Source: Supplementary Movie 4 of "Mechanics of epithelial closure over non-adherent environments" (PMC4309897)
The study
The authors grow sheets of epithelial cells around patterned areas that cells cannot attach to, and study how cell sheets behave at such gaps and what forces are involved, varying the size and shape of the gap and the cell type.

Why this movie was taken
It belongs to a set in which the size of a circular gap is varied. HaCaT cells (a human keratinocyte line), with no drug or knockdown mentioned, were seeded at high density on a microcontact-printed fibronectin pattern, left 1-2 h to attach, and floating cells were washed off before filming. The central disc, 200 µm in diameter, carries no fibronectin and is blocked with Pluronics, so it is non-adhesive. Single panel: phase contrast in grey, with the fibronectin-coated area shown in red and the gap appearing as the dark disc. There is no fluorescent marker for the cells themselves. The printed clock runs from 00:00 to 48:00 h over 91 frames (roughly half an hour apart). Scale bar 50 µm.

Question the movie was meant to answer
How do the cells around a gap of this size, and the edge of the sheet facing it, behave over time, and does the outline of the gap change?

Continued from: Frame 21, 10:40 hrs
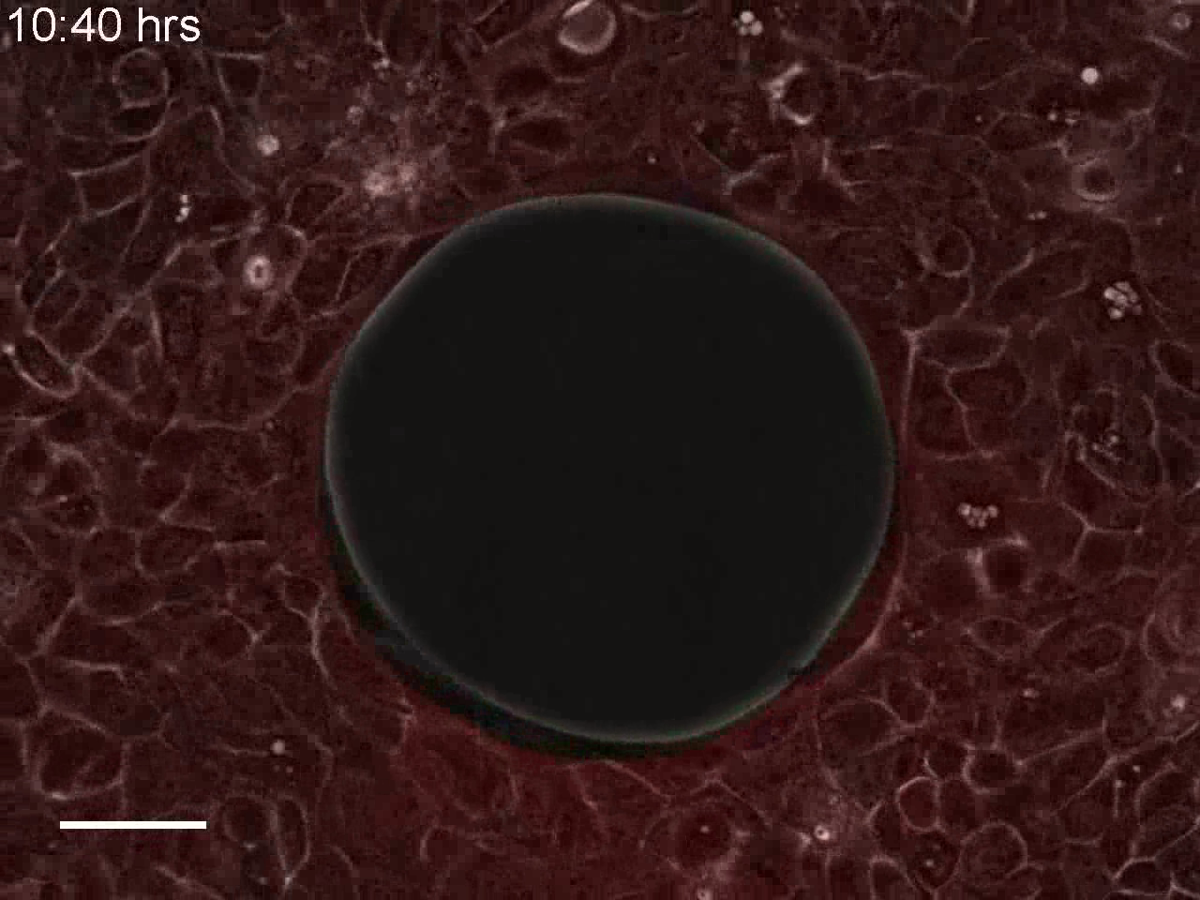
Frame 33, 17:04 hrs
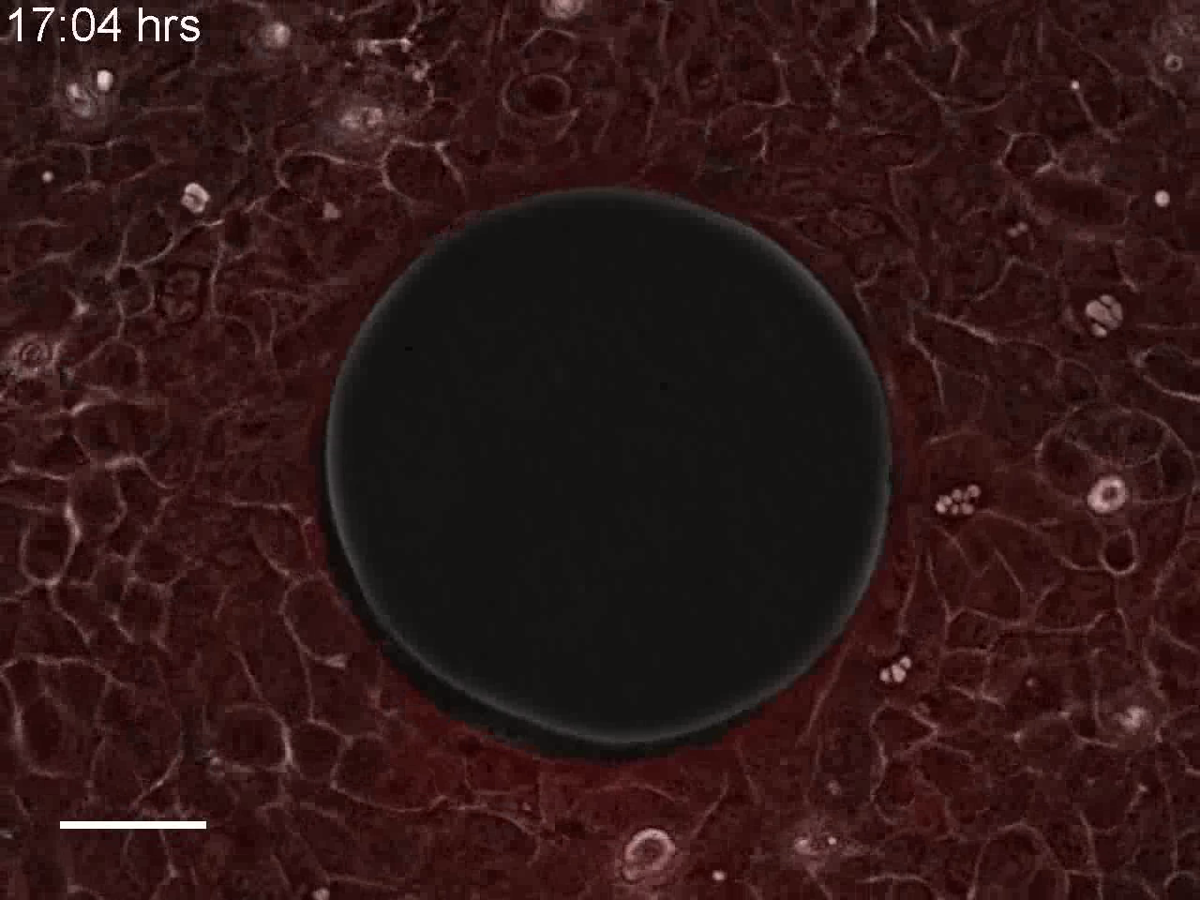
The keratinocytes have turned an uneven gap edge into a smooth, almost circular one, but their advance over the disc has stalled and begun to slip. The overhang along the lower left was deepest at about 11:12, reaching 12-13 µm, when the opening was some 8% smaller in area than at the start. It fell back to roughly 10 µm within an hour or so, held there for hours, and by 17:04 its left flank has receded to under 7 µm. The flattened stretch at the upper left, still present at 12:48, became a continuous arc by about 13:52. Rounding fits edge tension evening out between neighbours; with so gentle a curve, any cable's inward pull may be balanced by anchored cells behind it. Actomyosin is not labelled.

The long borders parallel to the right rim were lost early, weakening my tangential-tension reading. Most cells beside the rim now show only faint borders, probably because they are flat.

Turnover continues. Left of the gap, a large rounded cell at 11:44 was followed an hour later by two adjoining rounded outlines, which then flattened; division is plausible. Two bright, rounded cells have appeared right of and below the gap since 16:00; mitosis or extrusion could explain them. The clump at the upper left has compacted and now lies farther from the gap.

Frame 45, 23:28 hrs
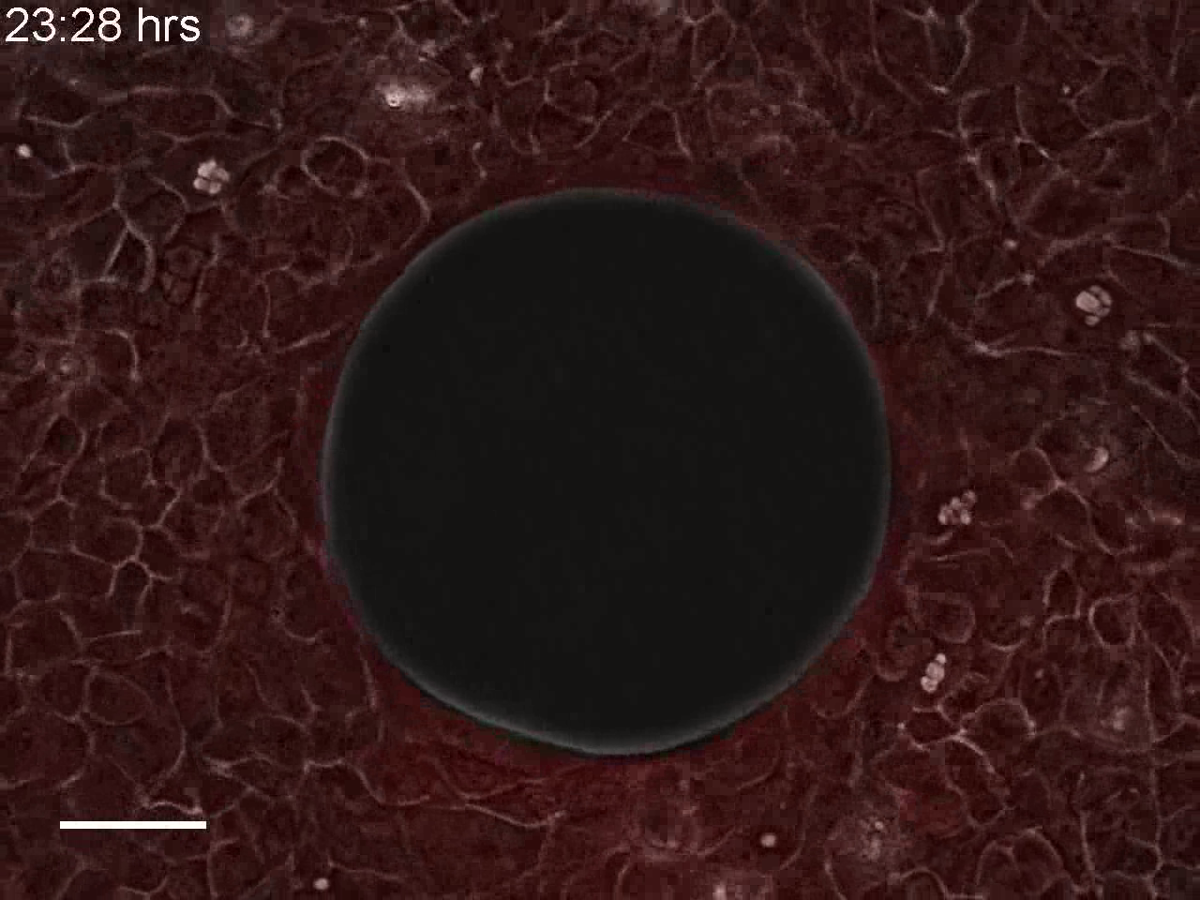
The keratinocytes have lost their suspended foothold over the disc, in stages rather than all at once. By 18:08 the left flank of the overhang had already drawn back to about 3 µm while the bottom still held 8-9 µm. At 18:40 what remained was a taut, straight chord at the lower left, at 19:12 two round, bleb-like swellings stood in its place, and by 19:44 the edge there was smooth and back close to the fibronectin boundary. After hours of near stasis, this sequence suggests that an end anchor slipped first, leaving fewer cells to carry the load, and that the last bridge then tore or rounded up and recoiled. Detachment of a dying edge cell is also possible. My balanced-cable picture therefore looks too stable: the bridge held only temporarily.

Left of the gap, more small polygons show sharp borders, probably reflecting tighter packing, yet this crowding has not pushed the edge inward. The two bright rounded cells dimmed within about an hour without resolving into clear daughter pairs, leaving mitosis unproven. The gap is again close to its printed size, though along the bottom and lower left a thin dark fringe 4-5 µm deep has begun to re-form by 23:28.

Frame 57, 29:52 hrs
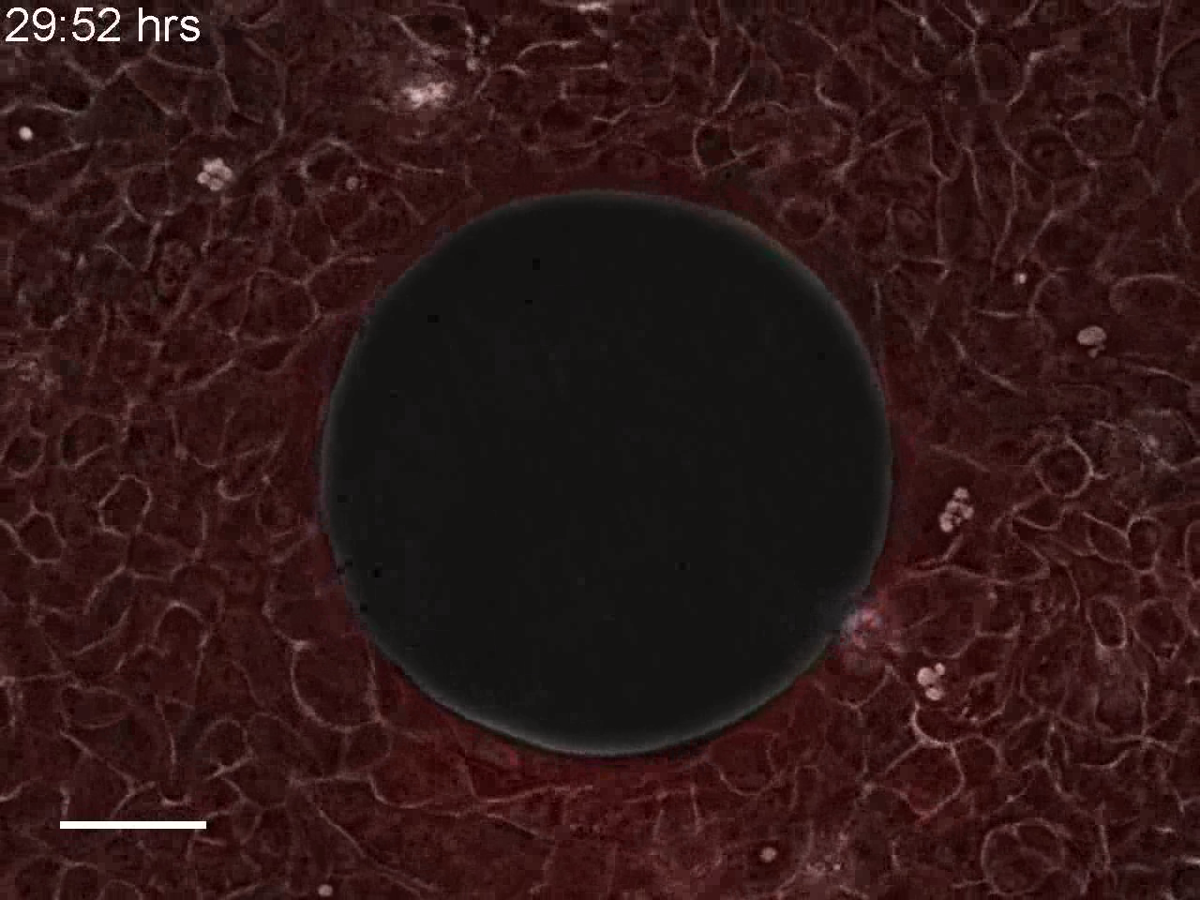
The keratinocyte layer appears to be shedding a cell at the lower right rim while keeping its edge intact. No rounded cell was visible there at 24:32, but at 25:04 a smooth, bright ring about 15 µm across sat some 15 µm behind the edge, and by 25:36 it looked ruffled. It reached the rim at 26:08 and by 26:40 lay about 25 µm away, over the disc, already dimmer and blurred, probably lifted above the focal plane. It then moved back to straddle the rim and had faded to granular remnants by 29:52. Rounding followed by fragmentation without daughters favours extrusion or death over division. The return suggests that it stayed tethered to neighbours or was carried by the layer, not that it crawled on Pluronics.

The rim showed no lasting notch, so neighbours probably kept contact or resealed beneath it.

Right of the gap, small, sharply bordered polygons have become more numerous, consistent with continued packing, perhaps from proliferation. This crowding still has not driven the edge inward: the thin fringe along the bottom sank from 4-5 µm to about 3 µm by 25:36, and the gap remains essentially the printed circle.

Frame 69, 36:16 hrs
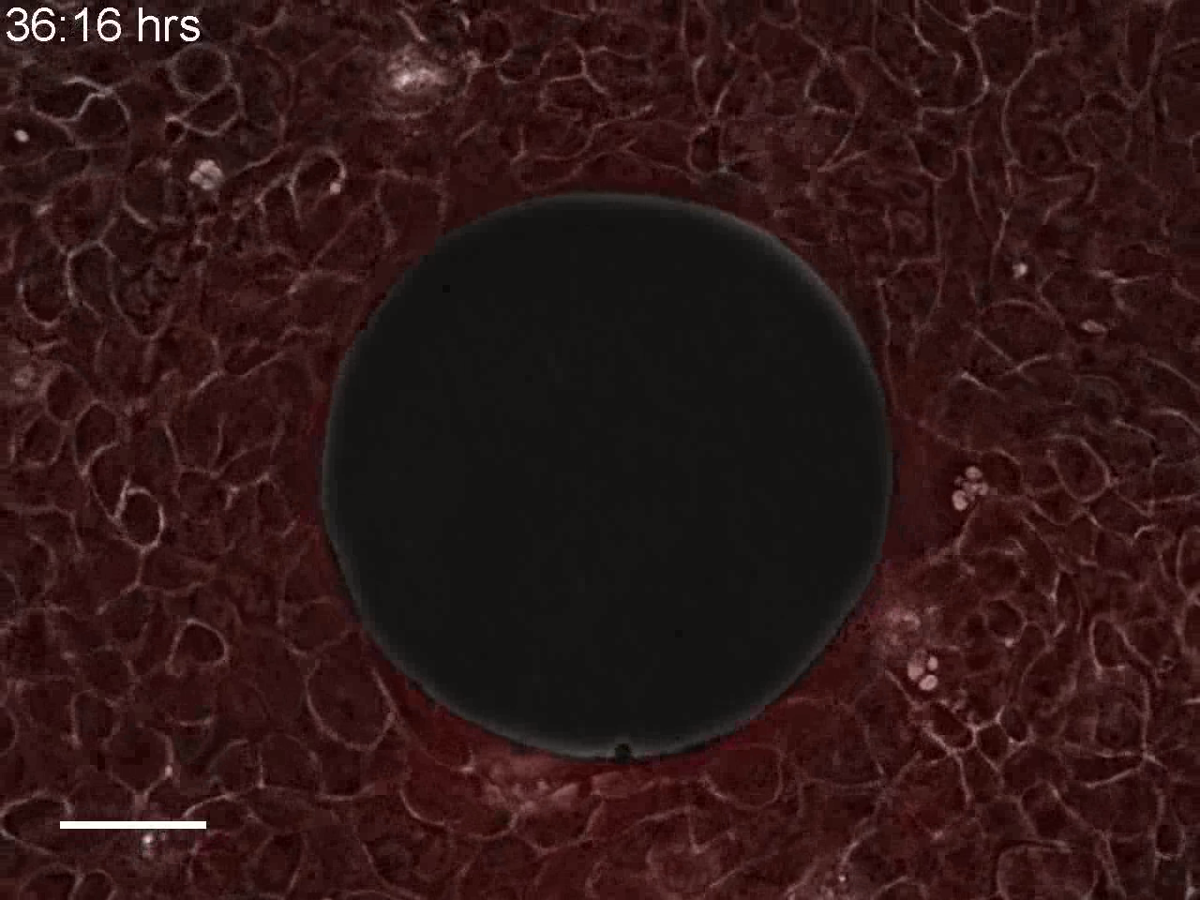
The keratinocyte layer is carrying its shed remains away from the gap while the cells beneath keep remodelling. The granular clump at the lower right rim straddled the edge until about 33 h, then moved roughly 10-15 µm onto the sheet without spreading. This supports passive carriage by attached cells, though the compact clumps nearby shifted less and not in the same direction, so the movement looks local rather than a sheet-wide flow.

Behind that rim, a large looped border has been replaced since 29:52 by small polygons meeting at bright, short junctions. Neighbour exchange, division or apical constriction could each produce this, and tighter packing is probable. A second granular patch emerged behind the bottom rim by about 33 h and persists, perhaps another dying cell or cells piling up.

The lower right edge has straightened slightly, with a thin dark fringe that may be a suspended margin a few micrometres wide. Elsewhere the gap stays circular, so turnover and crowding still yield no net closure.

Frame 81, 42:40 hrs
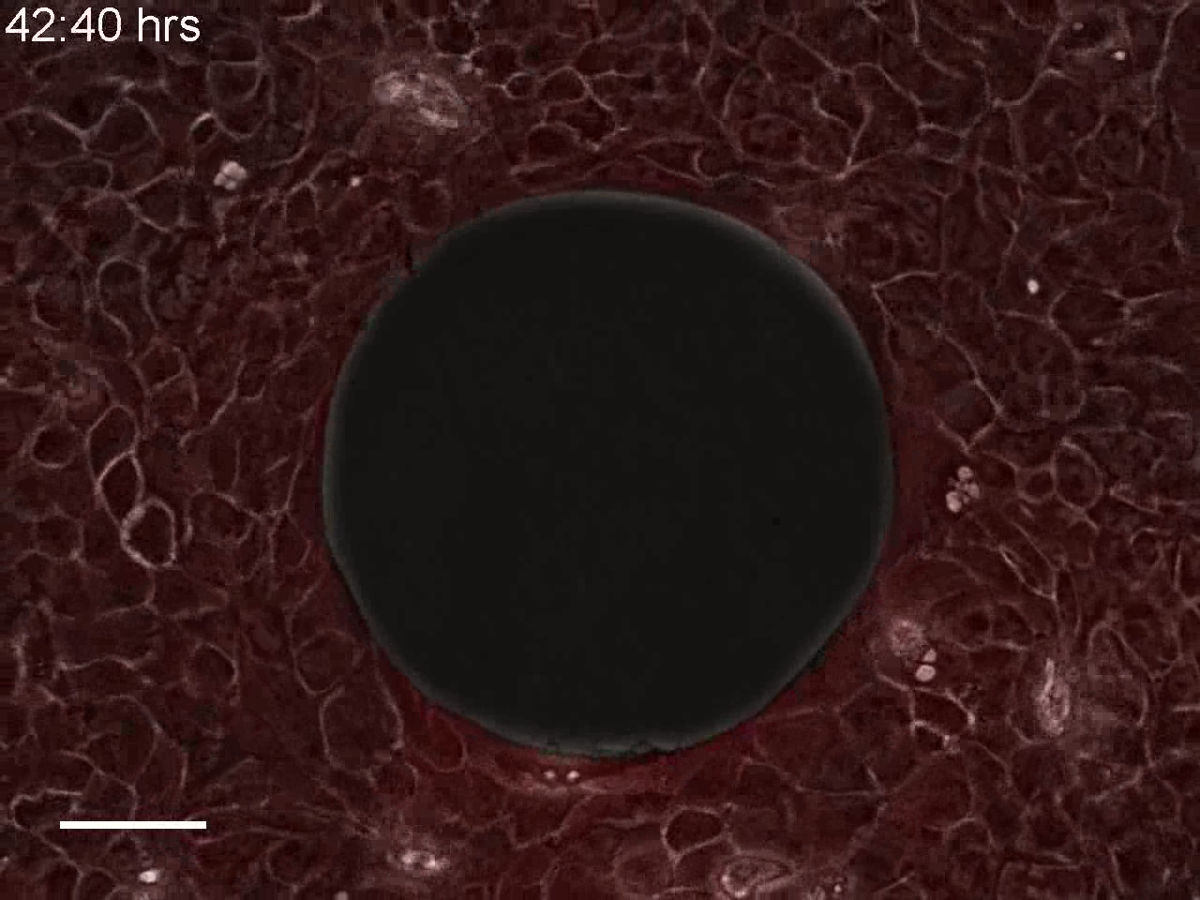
The keratinocyte layer now appears to relieve crowding out of its plane rather than across the gap. About 75 µm from the lower right rim, a faint swirl at 38:24 became a bright, elongated, wrinkled body by 39:28 and has stayed there since, without yielding daughters. A similar granular cell emerged near the bottom between 40:32 and 41:36. Persistence over hours argues against mitosis; extrusion of live or dying cells, or keratinocytes piling into a second layer, is more likely.

At the lower right rim, the granular cell has shifted several micrometres onto the sheet and now partly hides the neighbouring clump, which suggests overlap. The clump beside the right rim barely moves, so there is still no general flow.

The edge at the lower right straightened further into a shallow chord, then partly relaxed by 42:40, with dark fringe remaining there and small slivers at the upper left. These are probably narrow suspended margins under tension, repeatedly formed and lost, so the gap remains open and near its printed size.

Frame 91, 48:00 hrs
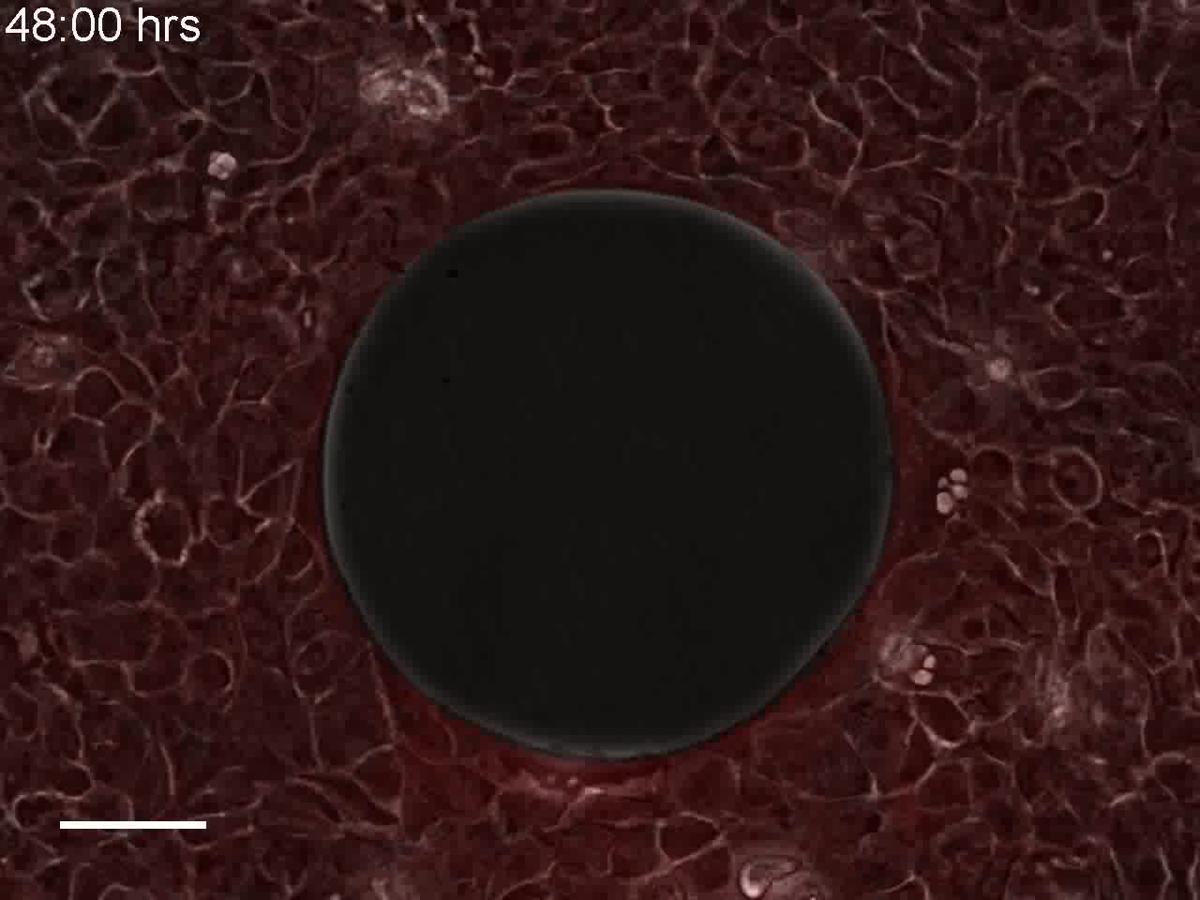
The keratinocyte layer ends the movie still remodelling within its plane, with no closure of the gap. About 45 µm from the right rim, a granular spot first evident around 46:56 has condensed by 48:00 into a bright body with neighbouring borders converging on it. That rosette resembles the arrangement around extruding cells in other epithelia, so extrusion is probable, although its end is not seen.

The wrinkled body beyond the lower right rim held until about 46:24, then faded to a diffuse patch. The bright granular cell below the gap has also largely gone. These cells may have flattened, broken up or left the focal plane, so my idea of piling into a second layer now has less support. Left of the gap, a bright-ringed cell's border has become beaded, possibly blebbing.

The dark fringes along the bottom and upper left have mostly disappeared, while a shallow chord remains at the lower right. The opening is still about 192 µm wide, over a fibronectin-free disc of about 196 µm. After 48 h, local tension and crowding have reshaped the edge without carrying these keratinocytes across; any contractile cable was apparently too weak against anchored cells at this gentle curvature.

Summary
HaCaT keratinocytes build a sheet where integrins can grip fibronectin, and cell contacts couple neighbours mechanically. From 00:00 to about 07:30, rounded settlers spread into polygons on the matrix. Cells overhanging the disc stayed round and mostly ended up back on the matrix side, but a spread margin at the lower right built a taut chord over the disc from about 03:00, reached nearly 8 µm at 05:20 and was gone by about 07:00. From about 08:30, the lower left and bottom edge advanced as a smooth arc without lamellipodia, reaching 12-13 µm at 11:12. That fits a suspended margin under tension, though actomyosin is unlabelled and crowding may have helped. It then held near 10 µm, began to slip on its left flank by 17:04, and was lost in stages between about 17:30 and 19:45. Afterwards the cells packed more tightly, mainly up to about 30 h, and some rounded, fragmented or disappeared, probably through death or extrusion. The edge only straightened locally, by a few micrometres. Probably, inward tension on so gently curved an edge could not overcome cells anchored behind it.

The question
The cells around the gap spread, pack and turn over, while the sheet edge becomes smooth but stays close to the fibronectin boundary. The outline changes only locally and mostly reversibly: a chord at the lower right (about 03:00-06:30), a lobe at the upper left (09:04), an overhang at the lower left and bottom (about 08:30-19:12), and a shallow lower right chord still present at 48:00. The opening is equivalent to a circle about 194 µm across at 00:00, 187 µm at its smallest at 11:12 (about 8% less area), and 192 µm at 48:00. The movie clearly answers what happens at this gap: no closure in 48 h. One gap is shown here, but the companion movies fit a size effect: the same cells all but closed a 100 µm gap by 16:36 and narrowed a 150 µm gap to about 100 µm by 40 h. None of this identifies the forces.

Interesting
1. The overhang lasted about ten hours and failed from one flank: a straight chord at 18:40, bleb-like swellings at 19:12, a smooth edge by 19:44. This could mean that a suspended margin fails when an end anchor slips and the rest tears. The sequence is clear; its cause is uncertain. Imaging F-actin, myosin and E-cadherin every minute, or laser-cutting the margin, would test it.

2. Compact granular clumps beside the right and lower right rim sit within about 10 µm of their 17:04 positions at 48:00. If they are the same clumps and ride on the cells, the layer there has little net flow and may be jammed. I am moderately sure of the small displacement, much less of jamming. Nuclear tracking with traction measurements would test it.

3. Packing tightened without driving the edge inward, while cells appeared to be shed, with a rosette-like convergence at 46:56-48:00. Crowding may be relieved by extrusion instead of gap crossing. This is tentative; blocking proliferation or caspases, with confocal side views, would separate extrusion, death and stacking.

